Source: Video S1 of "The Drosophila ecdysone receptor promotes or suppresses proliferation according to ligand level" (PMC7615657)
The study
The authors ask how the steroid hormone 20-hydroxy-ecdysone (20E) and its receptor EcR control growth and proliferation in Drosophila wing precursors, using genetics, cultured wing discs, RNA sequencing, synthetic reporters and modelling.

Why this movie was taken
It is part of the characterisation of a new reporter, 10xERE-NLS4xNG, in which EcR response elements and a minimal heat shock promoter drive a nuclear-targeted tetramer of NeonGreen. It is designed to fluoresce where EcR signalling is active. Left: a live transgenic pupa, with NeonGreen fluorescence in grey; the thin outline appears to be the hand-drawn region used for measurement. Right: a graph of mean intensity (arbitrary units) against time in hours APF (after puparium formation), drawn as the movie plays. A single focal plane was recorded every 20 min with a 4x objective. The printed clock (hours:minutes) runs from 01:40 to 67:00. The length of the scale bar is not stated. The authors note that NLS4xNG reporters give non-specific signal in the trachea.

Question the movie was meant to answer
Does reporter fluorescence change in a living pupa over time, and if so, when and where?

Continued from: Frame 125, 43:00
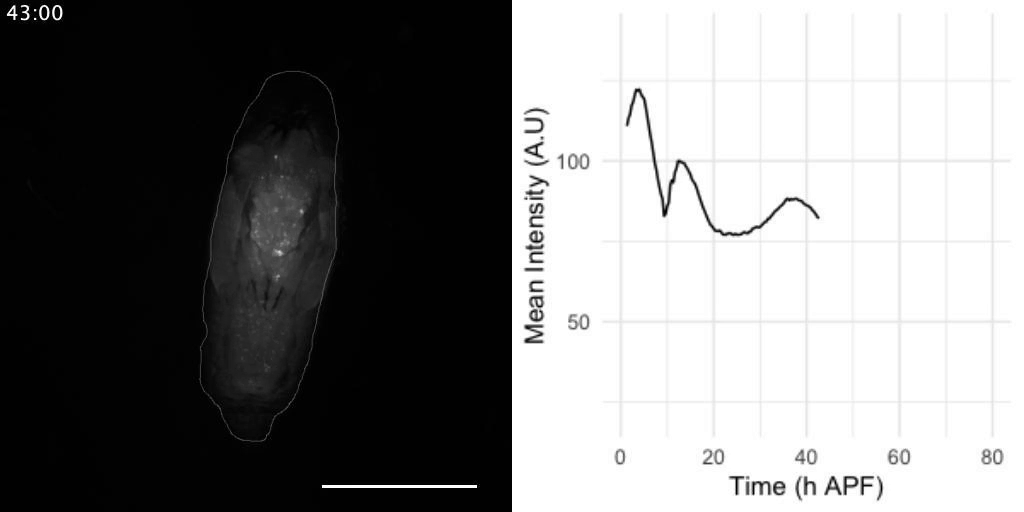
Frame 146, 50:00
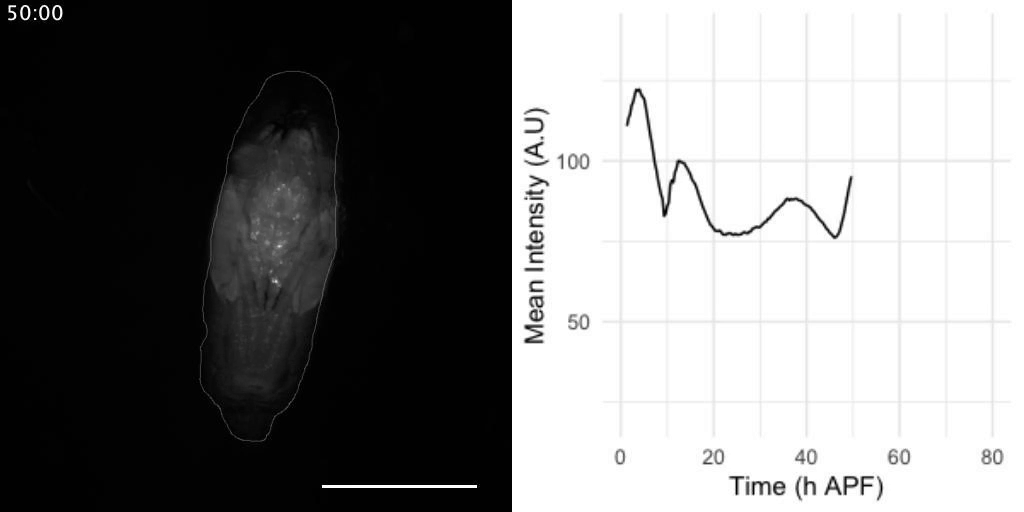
The pupa's head and adult appendages now drive a fourth, steep rise in reporter signal. The graph falls from about 82 to 76 by 46:20, then climbs to about 95 by 50:00, roughly 25% in under four hours and much faster than the previous rise. Part of the head starts to brighten at about 47:00 and the wings at about 47:20, across their whole blades; the legs and thorax follow from about 48:20. By 50:00 the wings have gained at least 50%, while the abdomen has gained nothing. Outlines stay put, so tissue movement is an unlikely cause. Expanding wings are known to fold within their cuticle sacs (PMC4883753), but that would not brighten the head.

New EcR-driven transcription in these tissues is possible. From other work the main 20E pulse is already declining, but a smaller peak is reported near 48 h APF, and the abdomen is known to develop later than the thorax (PMC4883753). A stage-dependent response to that peak could therefore explain the pattern. Adult cuticle, which the wing secretes at this stage, could instead add autofluorescence, and nuclei in the wings are too small to resolve here.

The thoracic block keeps its bright, rearranging cells but loses its sharp border as surrounding tissue brightens. In the abdomen, scattered spots give way to faint lengthwise rows, perhaps forming muscle or body-wall tissue.

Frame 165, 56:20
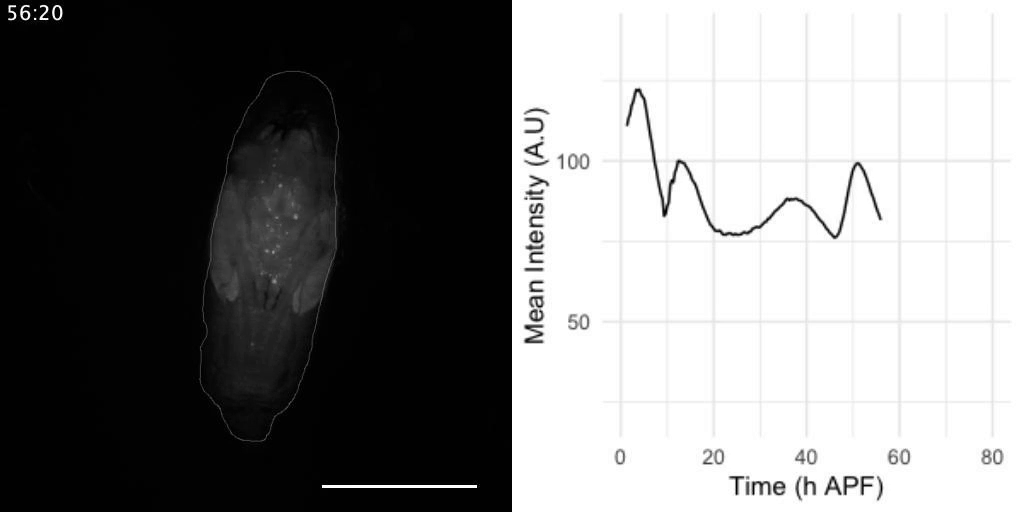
The pupa's fourth wave of reporter output is brief: synthesis in the appendages and thorax probably falls off, and NeonGreen loss takes over. The graph crests near 99 at about 51:00 to 51:40, then falls almost linearly to about 82 by 56:20, roughly 17%. A pulse this short weakens my suggestion that adult cuticle autofluorescence caused the rise, since cuticle signal should accumulate, although darkening tissue could mask it. A transient EcR response is now the better explanation. The smaller 20E peak reported near 48 h APF (PMC4883753) is a possible source, but nothing here measures hormone.

The thorax loses about a quarter of its signal, leaving fewer, more isolated bright spots that still change arrangement, probably larval fat body cells. A few line up along the midline of the head, so some may be moving forward there or entering focus. The wings peak slightly later, near 52:00, dim less than the thorax and stay distinct, so their NeonGreen may be cleared more slowly or still be replenished. The abdomen's lengthwise rows of spots largely fade, with outlines unchanged.

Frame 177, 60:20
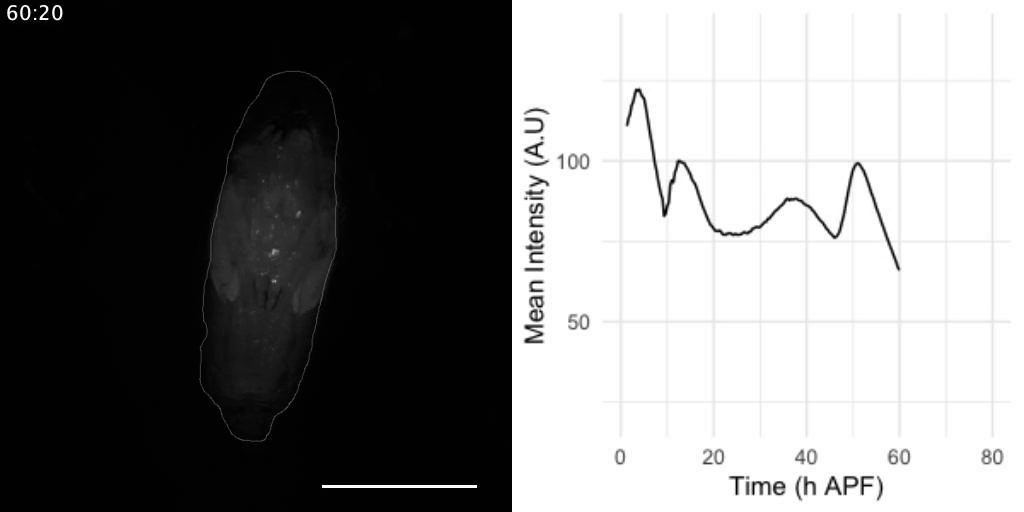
The pupa's reporter output falls below every earlier trough, as EcR-driven synthesis probably winds down across the body. The graph drops almost linearly from about 82 to 66, beneath the previous lows of 76 to 77. This argues against those lows having been a fixed floor of basal expression or autofluorescence, as I considered for the plateau, unless darkening tissue now lowers the floor too. Simple first-order NeonGreen loss should slow as the pool shrinks, yet this fall does not, so residual synthesis may still be declining, or darkening tissue, case tanning or bleaching may add to the loss.

The wings now dim clearly along with the thorax, at roughly 7% per hour, so any replenishment there seems to be ending too; the abdomen fades more slowly. Most fine thoracic spots fade, as does the row in the head. Against this, a compact bright cluster appears at the thoracic midline at 58:40. It stays in one place but flickers, changing shape and nearly halving or doubling in brightness from one frame to the next. That is too fast for reporter synthesis and clearance, and suggests loose fat body cells or debris gathered there and shifting in focus.

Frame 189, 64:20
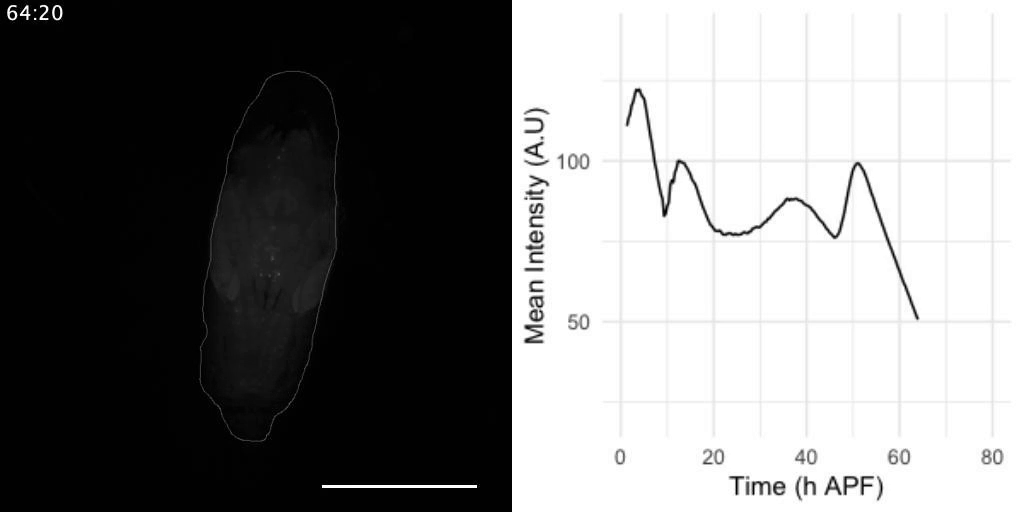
The pupa's EcR output keeps winding down, as expected if 20E is now low, as other work reports for late pupal life. The graph falls almost straight from about 66 to 51, roughly half its 51 h crest, with no hint of a new response. The fractional loss is slightly faster than over the previous four hours, so simple decay of a fixed NeonGreen pool does not suffice. Residual synthesis may be shutting off, NeonGreen turnover may be increasing, or darkening tissue or bleaching may be adding to the loss.

Head, thorax, wings and abdomen all dim with outlines unchanged, but at different rates: the thorax loses about 13% per hour, the head and wings 7–9% and the abdomen about 5%. The wings remain some 40% brighter than the abdomen. One uniform optical loss would not give such differences, so tissue-specific shutdown is possible; loss of bright cells from the thorax and a constant background in the dim abdomen could also contribute.

The thoracic midline cluster keeps changing shape in place, fades by 63:00, brightens again at 63:20 and is nearly gone by 64:20. That flicker is too fast for reporter synthesis and supports loose cells or debris shifting in focus. A short row of spots near the leg tips persists.

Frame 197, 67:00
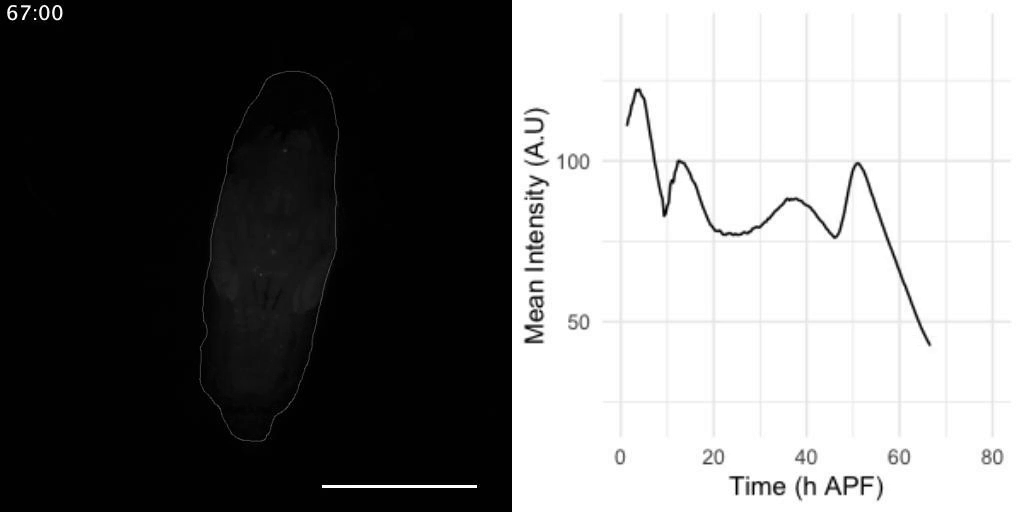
The pupa ends the movie with EcR output apparently close to shut down: no new pulse appears, and what remains may be mostly old NeonGreen being cleared. The graph falls from about 51 to 43, and its absolute slope eases for the first time since the 51 h crest. The fractional loss, about 6% per hour, now matches the previous interval and resembles the fall after the first peak, as first-order NeonGreen loss with little resynthesis would predict. Bleaching, darkening tissue and unknown background still limit that reading.

Wings, head, thorax and abdomen keep fading in place. The thoracic midline spots brighten weakly at 65:00, then fade, and the row near the leg tips dwindles to one or two spots, consistent with loose cells dispersing or leaving focus.

Overall, reporter output changes in four waves, peaking near 4, 13, 37 and 51 h APF. The first three plausibly follow the known pupariation, prepupal and pupal 20E pulses. The appendage-rich fourth may follow a smaller titre peak reported near 48 h (PMC4883753), but its absence from the abdomen shows that the response is not the same in every tissue.

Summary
20E pulses time metamorphosis by switching EcR–Usp from repressing to activating its targets, and the reporter turns that activity into nuclear NeonGreen with a lag. In this pupa, reporter output rose and fell four times. The first wave (about 122 near 4 h APF) was strongest in probable salivary glands and fell to about 83 by 09:40–10:00. A dark pocket, probably the abdominal air bubble, grew from about 07:00; the gut and glands shifted abruptly around 09:40–11:00. By 11:20 the head had probably everted and the wings and legs were extending, and a second wave reached about 100 near 13 h. Output fell to a plateau near 77 (about 21–28 h), rose to about 88 near 37 h, and dipped to 76 by 46:20. The fourth wave reached about 99 near 51 h, with part of the head, wings, legs and thorax brightening but not the abdomen. Signal then faded body-wide, at different rates, to about 43 by 67:00. From other work, the first three waves plausibly follow the pupariation, prepupal and pupal 20E pulses; the fourth may follow a smaller titre peak reported near 48 h (PMC4883753).

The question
Yes, reporter fluorescence changes over time; the movie shows this clearly for the whole body, with peaks near 4, 13, 37 and 51 h APF on the graph. Where it changes is answered only partly. Probable salivary glands dominate at 01:40–08:20 and a thoracic block at 18:00. The third rise is spread over abdomen, legs and wings, and the fourth over head, appendages and thorax; by 67:00 all are dim. One focal plane, moving organs and low magnification leave most tissues uncertain, especially around 10–12 h. The movie does not show that EcR causes each wave: it covers one animal, without hormone measurements, a mutated-element control or corrections for bleaching and tissue darkening.

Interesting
1. The wings gain at least 50% across their blades from about 47:20, while the abdomen gains nothing. A systemic 20E peak near 48 h could drive this only if tissues differ in readiness, hormone uptake or EcR. The brightening is certain, its cause is not. Test: compare a reporter with mutated EcR elements, and knock down EcR or the importer EcI in the wing.

2. Peak height falls from 122 to 100 to 88, although other work reports the pupal pulse as the largest (PMC5155522). Loss of bright larval tissue, changing EcR levels or optical attenuation could explain this. I am fairly sure of the mismatch, though not of its cause. Test: measure 20E and reporter transcripts in staged, dissected tissues, beside a constitutive NeonGreen control.

3. Bright spots in the thorax, and a few in the head, change arrangement between frames after ecdysis. They may be loose larval fat body cells retaining NeonGreen, which are known to swim at about 3 µm/min in the pupa (PMC12148041). I am moderately confident that they move, less so of their identity. Test: mark fat body with a second colour and image at higher magnification, in several planes and at shorter intervals.

